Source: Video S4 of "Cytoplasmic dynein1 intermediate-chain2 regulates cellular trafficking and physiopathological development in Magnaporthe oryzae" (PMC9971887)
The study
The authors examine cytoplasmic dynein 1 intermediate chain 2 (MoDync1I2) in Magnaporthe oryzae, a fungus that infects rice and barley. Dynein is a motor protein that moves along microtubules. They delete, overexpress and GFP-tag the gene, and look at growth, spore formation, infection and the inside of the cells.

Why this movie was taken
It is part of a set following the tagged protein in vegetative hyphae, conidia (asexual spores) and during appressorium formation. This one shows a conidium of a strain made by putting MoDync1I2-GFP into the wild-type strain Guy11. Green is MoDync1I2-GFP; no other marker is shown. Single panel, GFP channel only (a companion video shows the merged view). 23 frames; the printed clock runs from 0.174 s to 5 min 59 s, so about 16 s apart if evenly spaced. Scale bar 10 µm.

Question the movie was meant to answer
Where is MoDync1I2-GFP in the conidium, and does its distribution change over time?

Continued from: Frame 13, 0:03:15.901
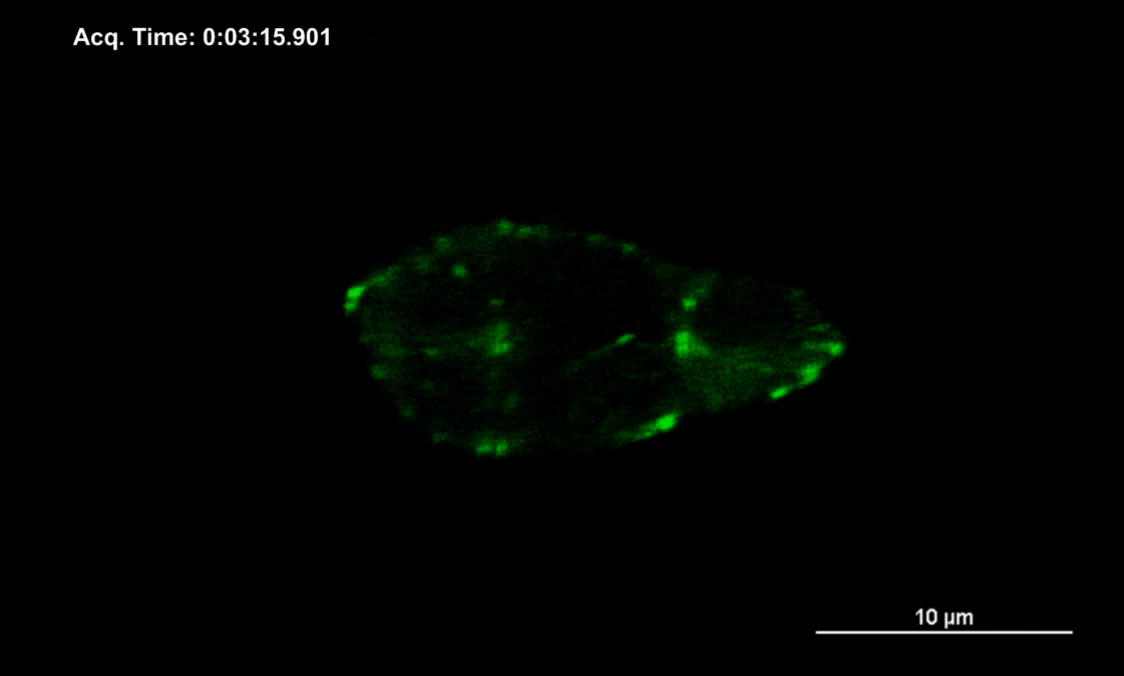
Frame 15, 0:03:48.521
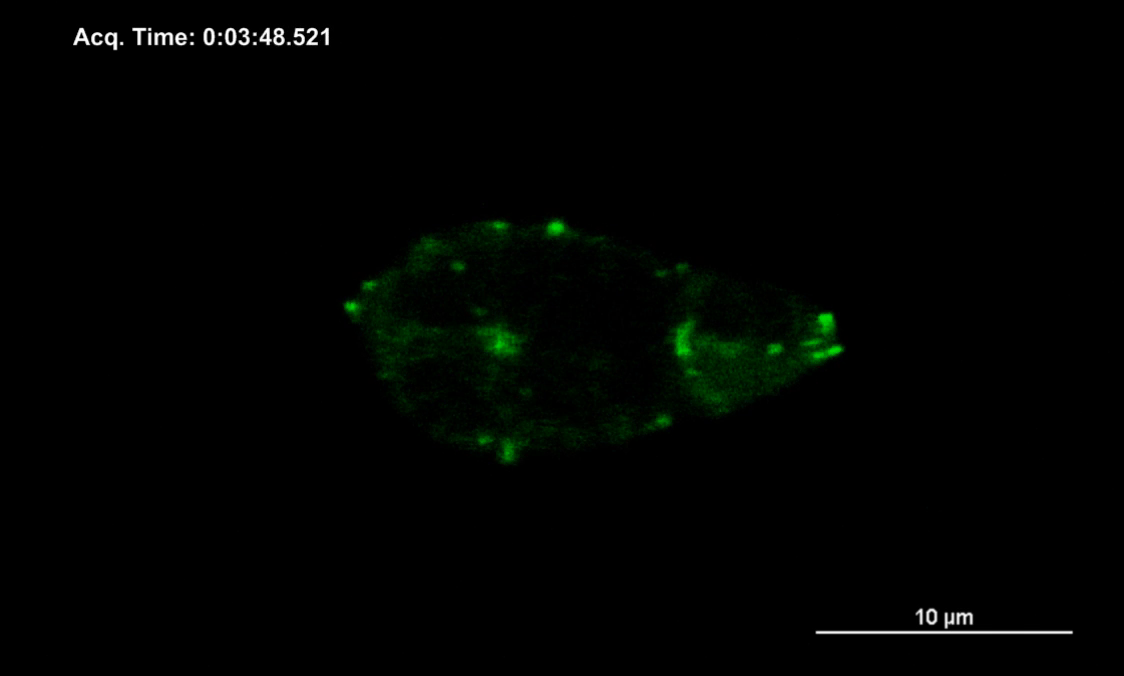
MoDync1I2-GFP returns to a largely spot-based pattern as the tracks fade, while the apical tip is reloaded. In the middle cell, the comet loses its tail by 3:32, its head having advanced only about 0.3 µm, and is gone by 3:48. Steady growth at the 0.1–0.2 µm/s I estimated earlier would have carried it most of the way to the septum, so sustained plus-end growth is not supported. The end may have paused and shortened, shed its dynein, or left focus.

The side-wall spot beside the apical septum dims and loses its tail but holds its position, with a second spot briefly beside it. A fixed cortical site that retains a changing amount of dynein fits best. In the basal cell, protein stays beside the attachment scar, and the small internal spot seen at 3:16 is still within about 0.3 µm of its place, unlike most spots.

By 3:48, short rods converge on the apical tip, a bright spot occupies one flank, and another lies about 2.6 µm behind, probably on microtubules; direction is unresolved. The basal septal pool dims and then recovers, so this persistent site also exchanges protein, focus permitting.

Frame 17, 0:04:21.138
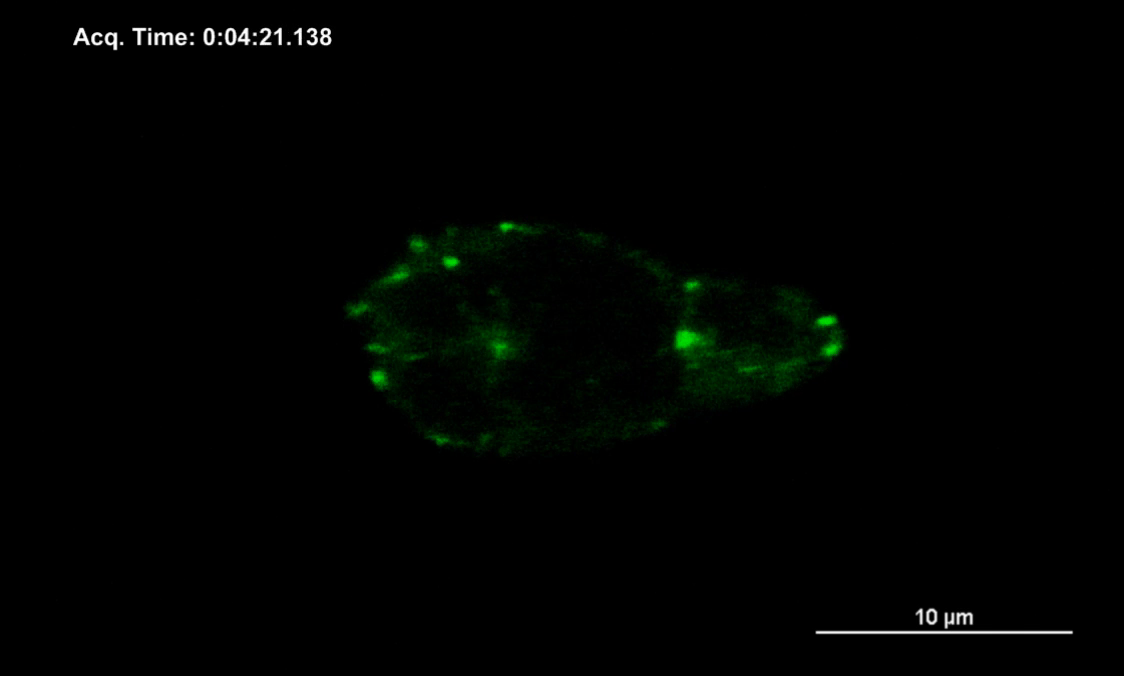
MoDync1I2-GFP now loads onto the basal cell's cortex, which held few spots at 4:04 but by 4:21 carries several spots and short rods around the pole. Some rods point inward toward the basal septum, as expected if several microtubule ends carrying dynein reach the pole. The basal septal pool is dimmer than at 3:48, so it could have supplied some of this protein, though no continuous track connects them.

One spot inside the basal cell behaves differently. It has been followed since 3:16, and it now more than doubles in brightness while shifting only about 0.3 µm in 33 s. Over the whole 65 s it moves about 0.5 µm, or less than 0.01 µm/s, far slower than a motor run or a steadily growing microtubule. Dynein held on a slow organelle, perhaps a spindle pole body beside the dark compartment, would fit; a small aggregate could too.

In the apical cell, a septum-to-tip track forms at 4:04 with protein gathered at the apex, then breaks up, leaving a rod and two spots flanking the tip. Meanwhile the apical septal pool splits into two spots, then appears as one compact, very bright spot. The site endures, but its dynein is clearly reorganised within 16 s.

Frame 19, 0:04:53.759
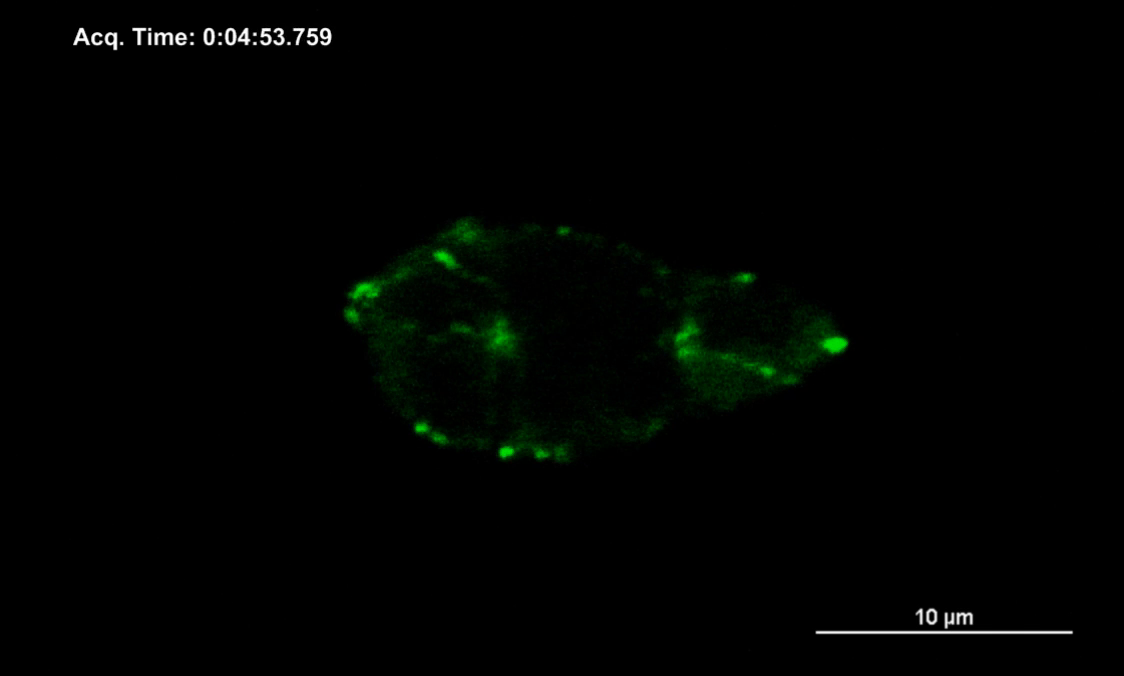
MoDync1I2-GFP leaves much of the basal pole's cortex and regroups at fewer sites. Most pole spots are gone by 4:37, and a hooked cluster forms there by 4:53. Over the same interval, spots line the outer part of the basal septum, then bright spots occupy the septum–wall corner and the adjacent middle-cell wall. Delivery along septum-hugging microtubules would fit, although the spots cannot be linked individually. The basal septal pool dims, then recovers with a short branch into the basal cell.

The slow internal spot in the basal cell holds its place, then stretches into a rod of about 1 µm with a faint tail toward the septal region. This makes a free aggregate less likely and suggests a paused microtubule end, slow cargo or a spindle pole body with an attached microtubule.

In the apical cell, the paired tip spots give way to one strong pool. The compact apical septal pool splits again, and a track from it runs about 3.4 µm to a bright spot near the flank, showing the septum-rooted route in use again.

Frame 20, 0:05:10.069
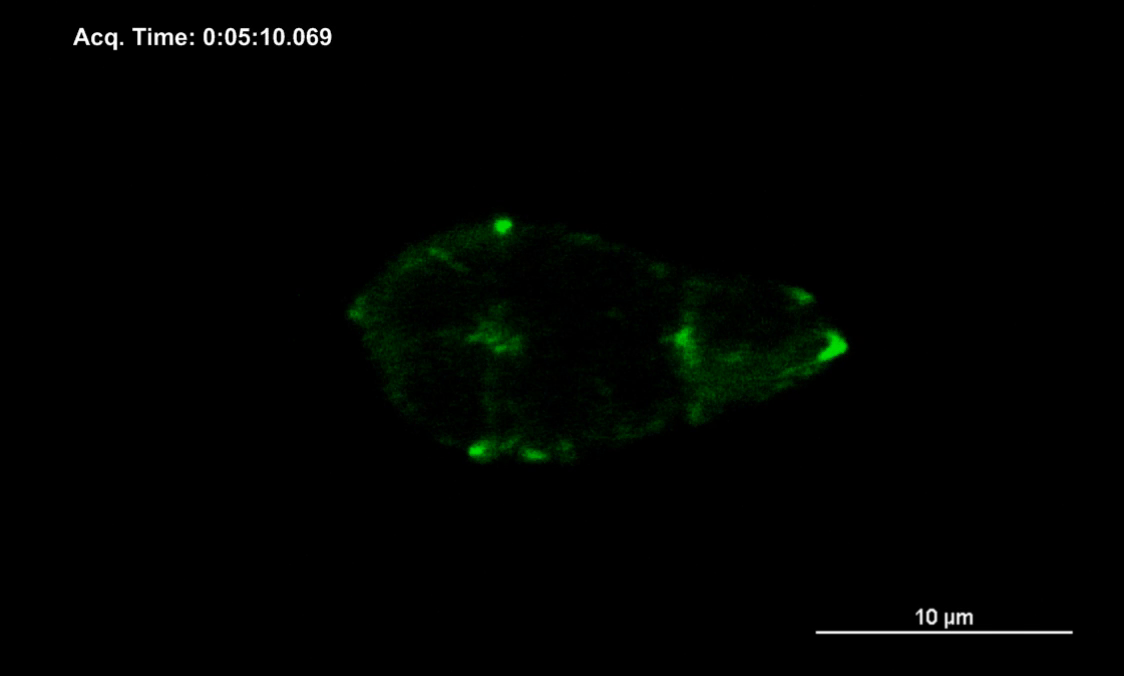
MoDync1I2-GFP leaves the basal pole and concentrates at both ends of the basal septum. The hooked pole cluster shrinks to a weak spot and the nearby side-wall pair disappears. One septum–wall corner gains a compact, bright spot where signal had been diffuse, and the other keeps several. Its brightest spot now seems to lie on the basal-cell side of the septum, so it is probably a new capture event rather than the earlier middle-cell spot moving across. The mid-septal pool dims and fragments, and may have supplied the corners.

The internal basal rod fades to a thin streak with the same place and slant. Dynein leaving a paused microtubule would fit better than an aggregate, focus permitting.

In the apical cell, the septum-rooted track is lost and the tip pool becomes hooked. The opposite flank spot is replaced by one about 2.3 µm nearer the tip. If it is the same spot, roughly 0.14 µm/s again suits a growing microtubule end.

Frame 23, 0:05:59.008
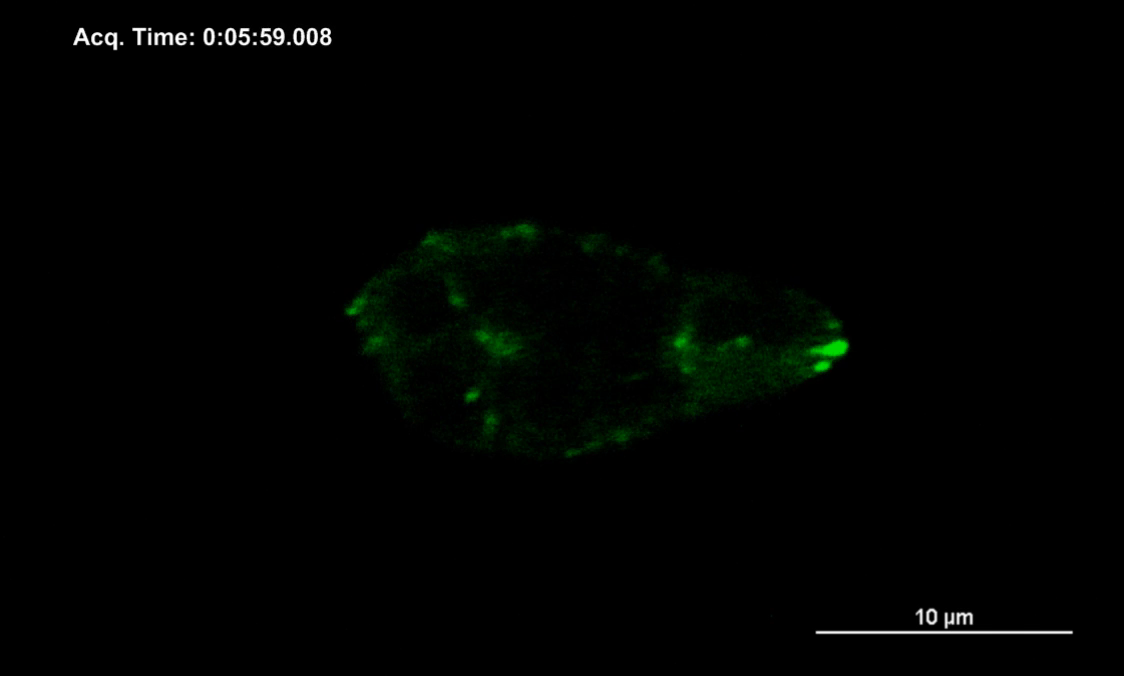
MoDync1I2-GFP drains from the apical tip and then reloads there. The hooked pool weakens through 5:26 and 5:42, when streaks converge on the tip, and by 5:59 two bright rods point back into the cell. Rods aligned this way fit several microtubule ends gathering dynein, with direction still unresolved.

At the basal septum, one corner spot fades by 5:42. The other lasts until then, and at 5:59 is replaced by two spots 1–2 µm closer to the septal centre, possibly dynein released toward minus ends there. The basal track reaches near the pole at 5:26, ends in a bright head about 1.5 µm short at 5:42 and then fades, as in microtubule shortening or inward cargo movement.

In the middle cell, an internal spot gives way to a side-wall spot that is gone by 5:59, another brief cortical visit. Both septal pools last to the end. They are about a third dimmer than at the start, but the whole spore has lost about a quarter of its signal, so bleaching probably explains most of this. The conidium keeps fixed septal hubs while its tip, cortex and tracks are repeatedly reloaded.

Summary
Dynein carries cargo toward microtubule minus ends, and its intermediate chain couples the motor to dynactin and cargo. In this three-celled conidium, MoDync1I2-GFP keeps two lasting pools at the centres of the septa while its other sites are repeatedly reloaded. The septal pools persist from 0:00 to 5:59, though they split, dim and recover; their slow decline by about a third is probably mostly bleaching. Tracks, probably microtubules, meet these pools and come and go: a septum-to-tip track spans about 3.5 µm at 1:38, is nearly continuous at 2:10 and dims by 2:27, while a basal track nearly reaches the pole at 2:43. The apical tip fills by 1:05, holds little at 2:10, and ends with bright rods at 5:59. Most cortical spots change within one or two 16 s intervals, as at the basal pole between 4:21 and 4:37. One spot inside the basal cell is an exception, drifting less than 1 µm from 3:16 to 4:53. Cycling of dynein through dynamic microtubule ends would explain most of this, but microtubules were not labelled and direction was never resolved.

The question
MoDync1I2-GFP lies at mid-septal pools, on thin tracks, in spots and rods along the cortex, septum–wall corners and attachment scar, at the apical tip, and in a weak cytosolic pool. Its distribution changes clearly: the septal pools are present at 0:00, 1:38, 2:27, 4:21 and 5:59, while tracks and cortical spots differ among these frames. The movie therefore answers the question clearly for this conidium at the level of pattern. It answers only partly why the pattern changes. Sampling every 16 s is too sparse to follow individual motors, spots may leave focus, and no second marker identifies the structures. One conidium also cannot show how general the pattern is.

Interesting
First, tracks meet both septal pools, including from both cells next to the apical septum. Septa may organise microtubules, with dynein near their minus ends, or they may collect dynein from arriving plus ends. The second view gains weight from the 3:16 comet, whose head faced the septum, and from a companion hypha, where comets run into a septal pool from both sides at about 0.1–0.2 µm/s. Confidence is high that the hubs last and low about polarity. Imaging tubulin, EB1 and a γ-tubulin complex protein, with microtubule regrowth after benomyl washout, would separate the two.

Second, the cortex has preferred sites. The two corners of the basal septum are bright in 15 and 12 of 23 frames, and the basal pole beside the attachment scar in 13. One corner of the apical septum is bright in 10, while most other cortex is bright in far fewer. These sites may capture microtubule ends through a cortical anchor. Confidence is moderate for the preference and low for the anchor. Fast volumetric imaging with EB1 would exclude focus changes. Deleting MoAND1, the homologue of the dynein anchor Num1 that affects nuclear positioning in conidia (PMC6115875), would test capture.

Third, the apical tip is bright in 20 of 23 frames and repeatedly reloads without visible outgrowth. It may be a polarity site prepared for germination; in the companion appressorium movie, the germ tube emerged from this end. Confidence is high for reloading and low for its purpose. Photobleaching the tip, deleting kinesin-1 and following conidia through germ-tube emergence would test delivery and prediction of the germination site.

